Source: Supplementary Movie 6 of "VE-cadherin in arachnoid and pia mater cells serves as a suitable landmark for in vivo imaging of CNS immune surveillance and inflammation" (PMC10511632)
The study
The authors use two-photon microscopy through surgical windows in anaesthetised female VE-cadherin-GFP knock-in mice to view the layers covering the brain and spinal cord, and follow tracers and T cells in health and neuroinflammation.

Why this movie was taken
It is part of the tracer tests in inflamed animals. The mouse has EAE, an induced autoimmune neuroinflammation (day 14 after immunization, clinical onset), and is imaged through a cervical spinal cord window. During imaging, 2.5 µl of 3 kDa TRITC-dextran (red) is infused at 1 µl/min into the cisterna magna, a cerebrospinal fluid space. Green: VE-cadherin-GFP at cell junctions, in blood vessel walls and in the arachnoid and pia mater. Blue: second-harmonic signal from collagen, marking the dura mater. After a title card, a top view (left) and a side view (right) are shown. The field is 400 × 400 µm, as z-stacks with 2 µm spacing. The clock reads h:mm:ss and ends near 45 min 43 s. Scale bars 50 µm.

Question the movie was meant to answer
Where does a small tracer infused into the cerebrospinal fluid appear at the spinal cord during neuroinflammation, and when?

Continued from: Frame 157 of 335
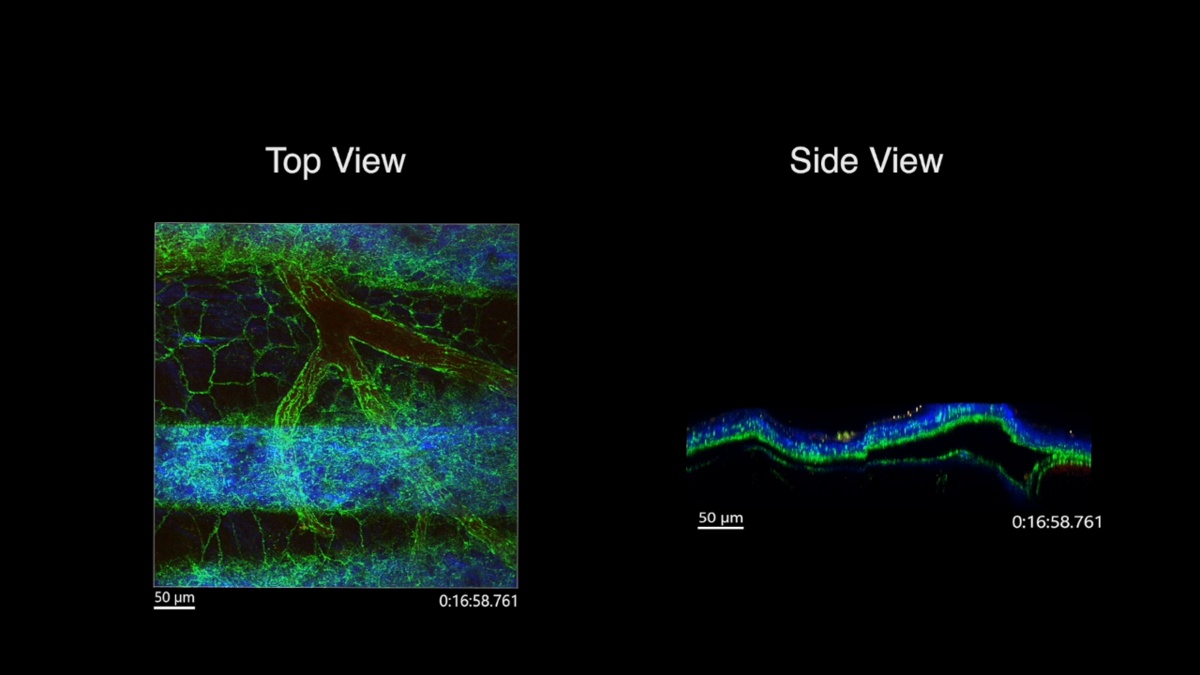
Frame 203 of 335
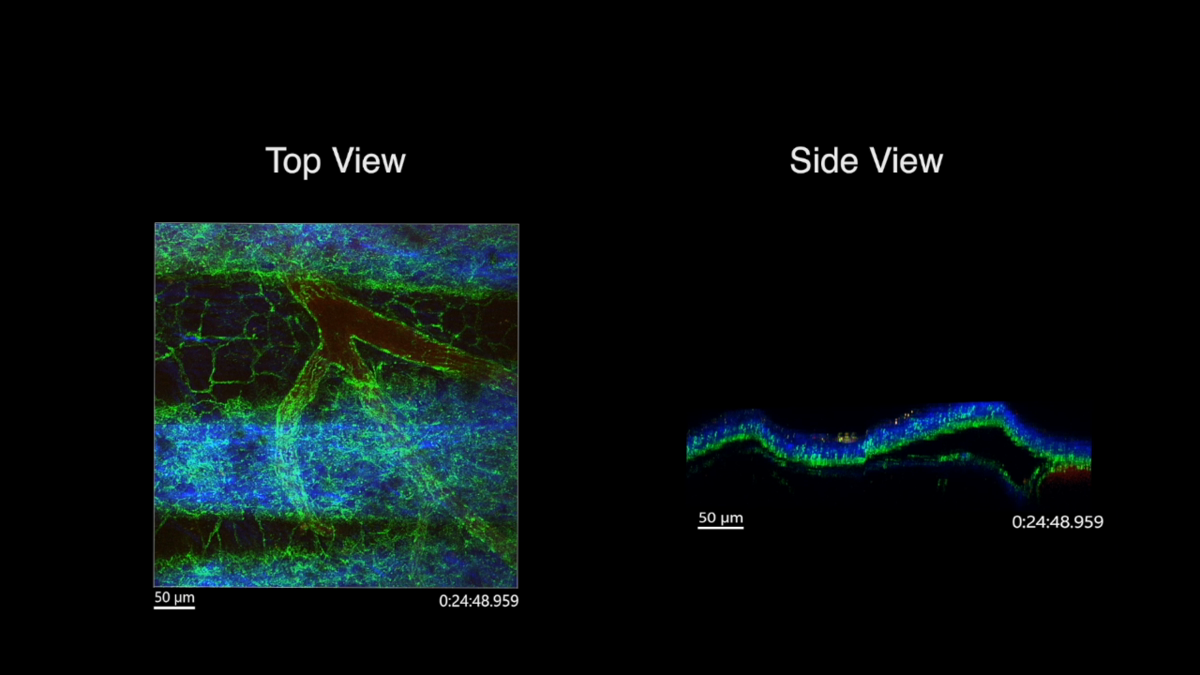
The dextran stays largely in the blood of the large vein and its tributary between about 17 and 25 min, with no clear spread across their walls. Luminal signal is somewhat stronger by the end in both views, which could mean tracer is still draining from cerebrospinal fluid into the circulation, although a slightly different section through the vessels would look similar.

The fluid space has stopped closing. The arachnoid–pia distance over the trough stays at about 13–16 µm, near its value before the opening, and the pocket under the dome keeps its depth. The layers shift downward only slightly and together, so the arachnoid and collagen widening in top view are tissue entering the section rather than further pressure relaxation.

The remaining pocket is still dark, and neither dura nor subpial tissue shows a clear diffuse gain. Other work in EAE, with larger tracers infused into a ventricle, found impaired flow along the spinal subarachnoid space while delivery to blood was maintained at onset (PMC11520187); poor local filling here could have a similar cause. Any local barrier defect remains undemonstrated, since tracer has not visibly reached the fluid side of these borders.

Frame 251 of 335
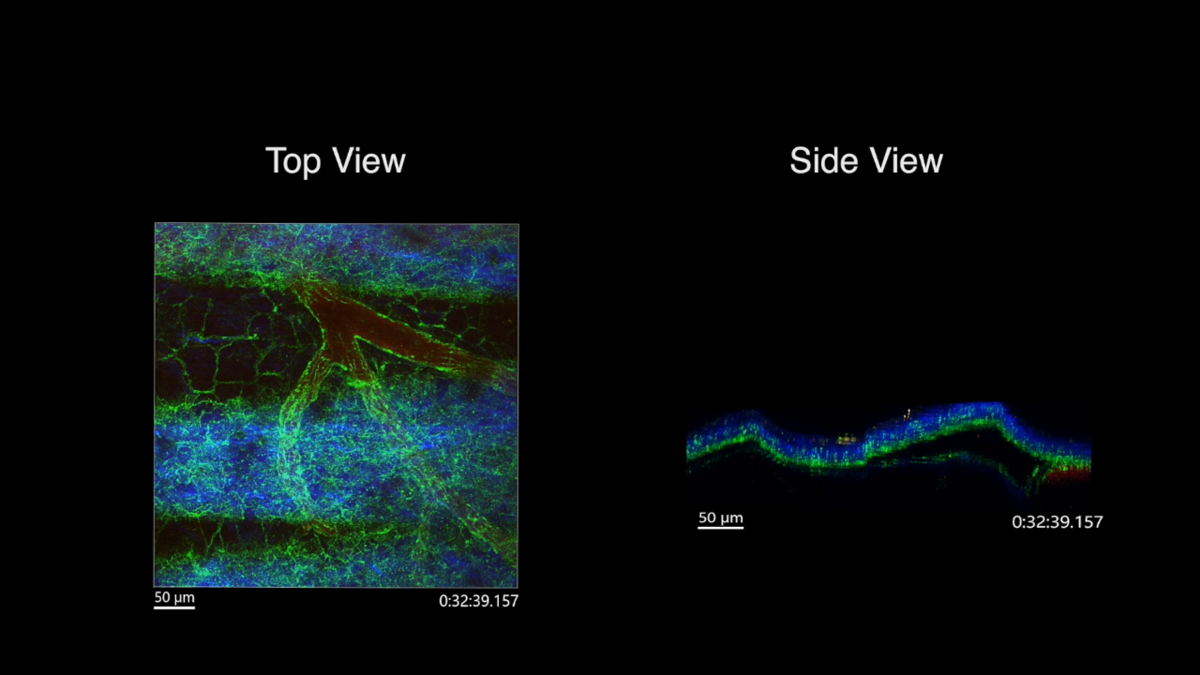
The system has reached a near-steady state: between about 25 and 33 min the dextran remains in the blood of the large vein and its tributary with no large further rise. Small dextrans are normally filtered rapidly by the kidney, so a sustained luminal signal suggests that cerebrospinal fluid outflow is still supplying the blood at roughly the rate of clearance. The VE-cadherin junctions bounding the lumen stay continuous; the branches show more lumen midway and more wall later, a reversible depth shift rather than endothelial remodelling.

The arachnoid and dura stay close to the pia. The pocket beneath the dome keeps its shape and stays dark, so the fluid displacement seen earlier has probably relaxed.

A very faint tracer-channel tint lies over the pial territories, but it was present at 25 min and has no clear counterpart in side view, so passage across the pia is not established. Since dural vessels are permeable, any later dural signal could also come from blood rather than across the arachnoid.

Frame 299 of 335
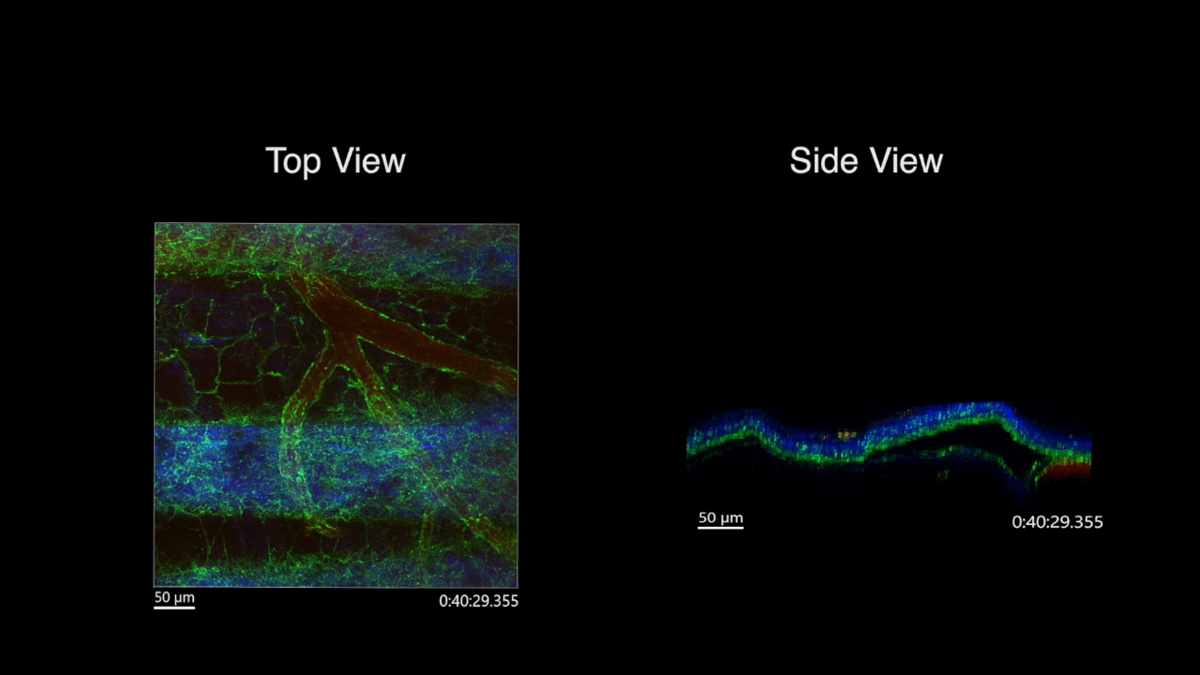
Dextran continues to circulate in the large vein and its tributary, close to a steady level. By 40 min the vein looks slightly stronger in side view while the tributary looks slightly weaker from above, so a real change in blood tracer cannot be separated from small shifts in depth.

GFP and collagen signals both dim over this interval. Collagen's second-harmonic signal does not depend on GFP or its bleaching, so part of this loss is probably optical, and fainter VE-cadherin outlines need not mean junctions are being lost. The gradually deepening tint along the edge over the large vein is most simply its luminal tracer seen through these dimmer layers, not dextran entering arachnoid or dura.

At 40 min 29 s a separate, very faint tracer signal first appears over the dura at another edge of the field, away from the large vein; its source is not yet clear. The tint over the pial territories also deepens slightly but stays far weaker than the vessel. The pocket beneath the dome remains dark, and no tracer front crosses arachnoid or pia in side view, so local barrier leakage is still unproven.

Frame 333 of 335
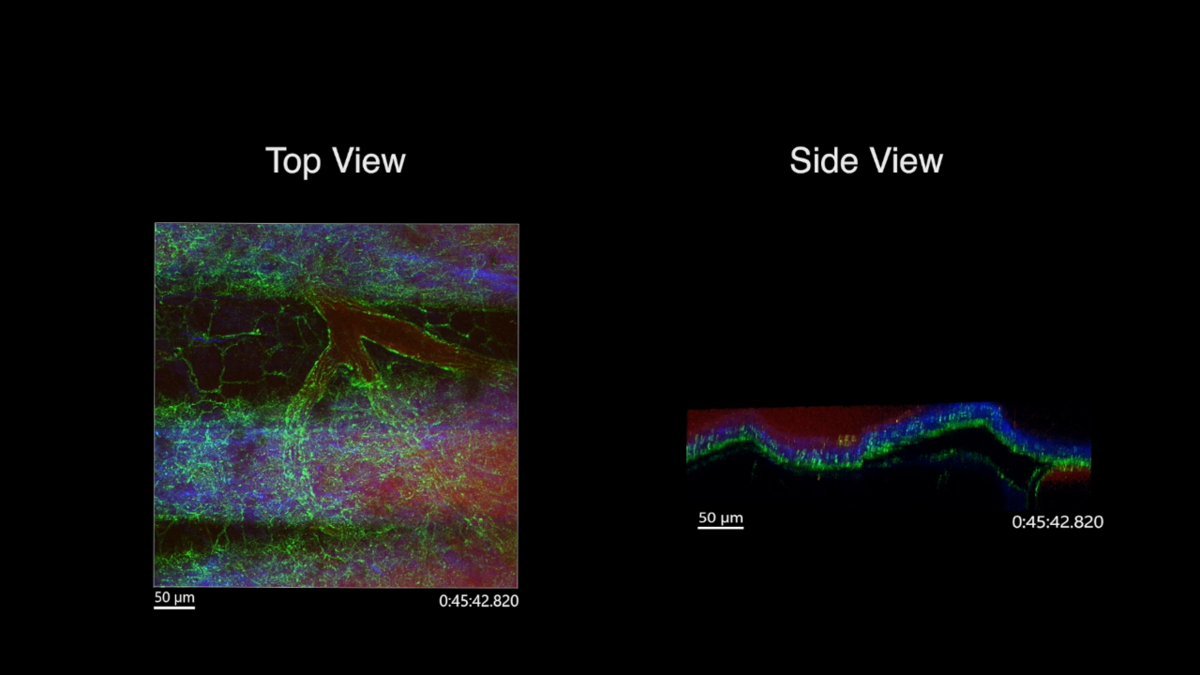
Dextran now collects outside the dura, in the space between its collagen and the window, and not in the subarachnoid space. From above, signal enters clearly from one edge by 41 min 48 s, crosses most of the field by about 44 min, and strengthens over the dura until 45 min 43 s. The side-view section shows it faintly at 44 min 24 s; by 45 min 43 s it fills the trough above the collagen, probably mixing with the outer dura, while the pocket beneath the arachnoid stays dark and no front crosses the arachnoid or pia.

This outside-in arrival suggests lateral flow from elsewhere. Cerebrospinal fluid could have escaped across a leaky arachnoid, along nerve root exits or at the surgical or cannula site; permeable dural vessels could also supply tracer, though luminal signal in the vein shows no matching surge.

VE-cadherin outlines persist where they can be seen, although GFP and collagen signals have dimmed together. Tracer therefore reaches the dural side, which would fit a border failure somewhere without demonstrating one here.

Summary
The dura, arachnoid and pia enclose the cerebrospinal fluid over the cord, and their junctions should govern where a small tracer can go. At clock zero, the subarachnoid space between the VE-cadherin bands of arachnoid and pia is dark. Between about 4 and 5 min, arachnoid and dura move away from the pia and their distance over the trough grows from about 14 to 37 µm, then 40 µm. It falls back to about 13 µm by 17 min and then stays near there, as if infused fluid had expanded the space and then redistributed. Dextran first appears at 5 min 13 s in a large surface vein at the margin, becomes visible in its tributary at 9–10 min, levels off there at about 14 min and persists to the end. A faint signal over the dura at another edge at about 40 min becomes, by 42–46 min, a spreading layer above the collagen. VE-cadherin outlines of endothelium and pia persist, and the remaining subarachnoid pocket stays dark.

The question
The movie answers this partly. Dextran appears in what is most likely blood, in the large vein from 5 min 13 s (within the interval ending at frame 100) and in the tributary from 9–10 min (frame 114), clearly by 14 min (frame 157). It reaches the outer side of the dura, probably including the outer dura itself, from about 40–42 min (frames 299 and 333). I saw no clear filling of the subarachnoid space and no front crossing arachnoid or pia; a faint tint over pial territories had no side-view counterpart. The timing and location are therefore fairly clear, but the route is not. Dural-side tracer is compatible with the title's barrier impairment, but this movie shows no local leak. In a healthy animal of the same study, fluorescent albumin visibly filled the spinal subarachnoid space from about 12 min while the large vessel beside it stayed dark; because the tracer is much larger, that is not a matched control. The infusion start is also unmarked, though the opening of the space suggests it was near 4–5 min.

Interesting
First, the subarachnoid space opens abruptly and closes over about 10 min, so its volume may respond to small infusions. I am fairly confident, since the layers move apart rather than together and the healthy animal shows similar widening after infusion. Recording cerebrospinal fluid pressure during imaging, with sham and slower infusions, would test this.

Second, dextran is visible in the large vein several minutes before its own tributary, while neighbouring cerebrospinal fluid stays dark. Tracer may enter the vein upstream and reach small vessels only after recirculating. Luminal location is likely, but the entry route is a guess, and vessel depth could exaggerate the delay. Other work in EAE found impaired spinal fluid flow with tracer delivery to blood maintained at onset (PMC11520187), which could help explain the dark space. Timed blood samples, a vascular dye of another colour and a wider field including the cisterna magna would help.

Third, tracer arrives over the dura from one side, with no matching surge in the vein. Fluid escaping at nerve roots, across arachnoid elsewhere, or at the surgical site could spread beneath the window. The outside-in pattern is fairly clear; its source is uncertain. Healthy controls given the same 3 kDa tracer, resealed windows and post-mortem tracer mapping with claudin-11 staining could separate these.

